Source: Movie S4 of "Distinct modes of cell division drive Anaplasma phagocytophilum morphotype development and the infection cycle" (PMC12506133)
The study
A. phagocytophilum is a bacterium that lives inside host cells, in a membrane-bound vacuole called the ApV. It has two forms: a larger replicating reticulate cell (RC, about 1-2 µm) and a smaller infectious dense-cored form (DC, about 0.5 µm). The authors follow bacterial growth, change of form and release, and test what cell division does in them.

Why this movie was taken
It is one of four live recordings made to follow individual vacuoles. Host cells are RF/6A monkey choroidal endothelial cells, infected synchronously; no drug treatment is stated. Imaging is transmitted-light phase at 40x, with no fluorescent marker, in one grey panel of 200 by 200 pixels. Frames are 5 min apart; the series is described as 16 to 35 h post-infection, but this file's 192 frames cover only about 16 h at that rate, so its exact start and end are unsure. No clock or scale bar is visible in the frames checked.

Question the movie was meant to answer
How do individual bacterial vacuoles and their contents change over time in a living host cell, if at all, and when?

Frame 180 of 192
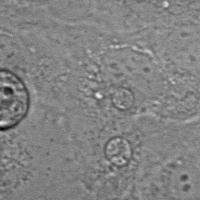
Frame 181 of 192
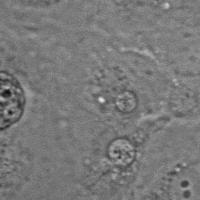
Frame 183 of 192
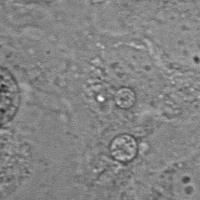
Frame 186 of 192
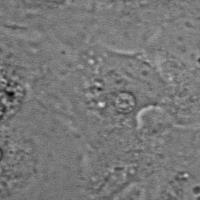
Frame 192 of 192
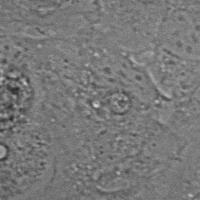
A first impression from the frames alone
A mature vacuole is lost within one 5-min interval with no shell, while its neighbour and the host nucleus persist. Frames: in 183 the vacuole is round, sharply rimmed and full of grains. Notes place its loss between 183 and 184, and it is absent in 186 and 192. The smaller ApV and the nucleoli remain visible. Inference: single-vacuole release, by surface fusion or rupture, without host lysis. Exocytic release of mature ApVs from RF/6A cells is reported elsewhere, but the speed and all-or-none character seen here could constrain the mechanism. Displacement out of the plane or field is not excluded.

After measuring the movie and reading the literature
Full bacterial vacuole vanishes within five minutes
One large bacteria-filled vacuole, sharply rimmed for over five hours, disappears between two pictures five minutes apart while a neighbouring vacuole stays; release of its bacteria is the likeliest cause, but no released bacteria are seen.

Anaplasma phagocytophilum leaves its host after turning into its small infectious form. Does one mature vacuole really vanish in a single five-minute interval, and is that new?

First, what failed. If the vacuole released its bacteria, grains should appear around it. They do not: dark puncta number 5 in frame 183 and 3-8 afterwards. The detector works, since in Movie S3 it rises from 5 to 20 when a vacuole opens. Depth and surface fusion cannot be tested in one phase plane. Release is therefore inferred.

The disappearance itself is real, as one event in one vacuole. Frame 183 shows a sharp rim and grains; they are gone in 184. Texture in the disc falls from 18.6 to 7.7 and stays near background in all nine later frames. The ring score falls from 0.61 to 0.22-0.31 in 185-192, while the smaller vacuole stays at 0.52-0.68. Frame 184 is the softest of the series, but 185-192 are sharper, and no matching ring appears elsewhere in the field.

Release remains the best explanation, at about 65%, mainly by analogy. In Movie S3 a vacuole gives way to scattered grains in one interval, which the authors mark as released bacteria. Bacteria could have drifted off within five minutes here. Exit of the intact vacuole from the plane fits the missing grains and shell too, and is put at 18%. Host survival is not fully shown: the persisting nucleus and smaller vacuole lie across a ridge that may be a cell border.

Across the three other movies, one shows a clear abrupt loss (S3), one an unresolved loss during defocus (S1), and one keeps its vacuole to the end (S2).

The smaller vacuole was not a steady neighbour throughout. An earlier granular vacuole next to it loses its ring at frames 132-135 (0.63 to 0.25), and a pale disc beside it later becomes the small vacuole seen at the end. The disc is faint in between, so this identity is probable. If right, Fig 3D's arrows follow two vacuoles, and two losses in this field are about four hours apart.

The source paper reports asynchronous single-vacuole exocytosis, draws it in Fig 11 and shows a one-interval release in Fig 3C. Fig 3D silently lacks the larger vacuole at 31 h 55 min, although the text uses this movie for long retention. Earlier work shows vacuole-by-vacuole release in these cells. What is left is one more case, without visible residue, and an upper limit on its speed.

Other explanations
(1) Whole vacuole leaving the plane or cell (extrusion, displacement), about 18%: predicts no grains and no shell, as seen. Against: no blurred disc in 184-192 and none in the field. A bright body touches the vacuole in 182-183, nature unknown. Not testable without z-stacks.
(2) Rupture into cytoplasm or collapse/degradation in place, about 13%: against, no rise in puncta; for, individual DCs (about 0.5 um, inferred about 1.5 px) may be invisible among cytoplasmic grains.
(3) Focus, splice or display artefact, about 2%: later frames recover focus, neighbour stays, no repeats; 184 itself is soft.
(4) Host lysis, about 2%: no collapse seen at the site. A different rounded cell at the left edge loses its sharp rim gradually over 181-185; a shared cause is not excluded.

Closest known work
Nearest: PMC12506133 (opened, source). Same cells, one-interval release of a single vacuole in S3 and asynchronous exocytosis; what is left is one larger vacuole lost in S4 without visible grains or remnant.
PMC9765717 (opened at passages): fixed RF/6A cells; Rab27a/Munc13-4 exocytic route; one cell with one full and one releasing vacuole. No timing found in passages read.
PMC13293403 (opened at passages): release where vacuoles abut the plasma membrane with local actin loss in HL-60; no single-event timing in passages read.
PMC3004962 and PMC5353685 (abstract openings only): Ehrlichia exit; Chlamydia inclusion rupture then host lysis, which is not seen here.

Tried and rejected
Defocus or repeated frame: rejected. Movement within field: rejected. Dispersed grains: not found here, found in S3. Link to left-edge cell: not shown. Texture SD as sibling-switch test: not discriminating; ring scores used instead. Not possible: z-stack, surface marker, faster frames, uninfected control. Five literature searches.

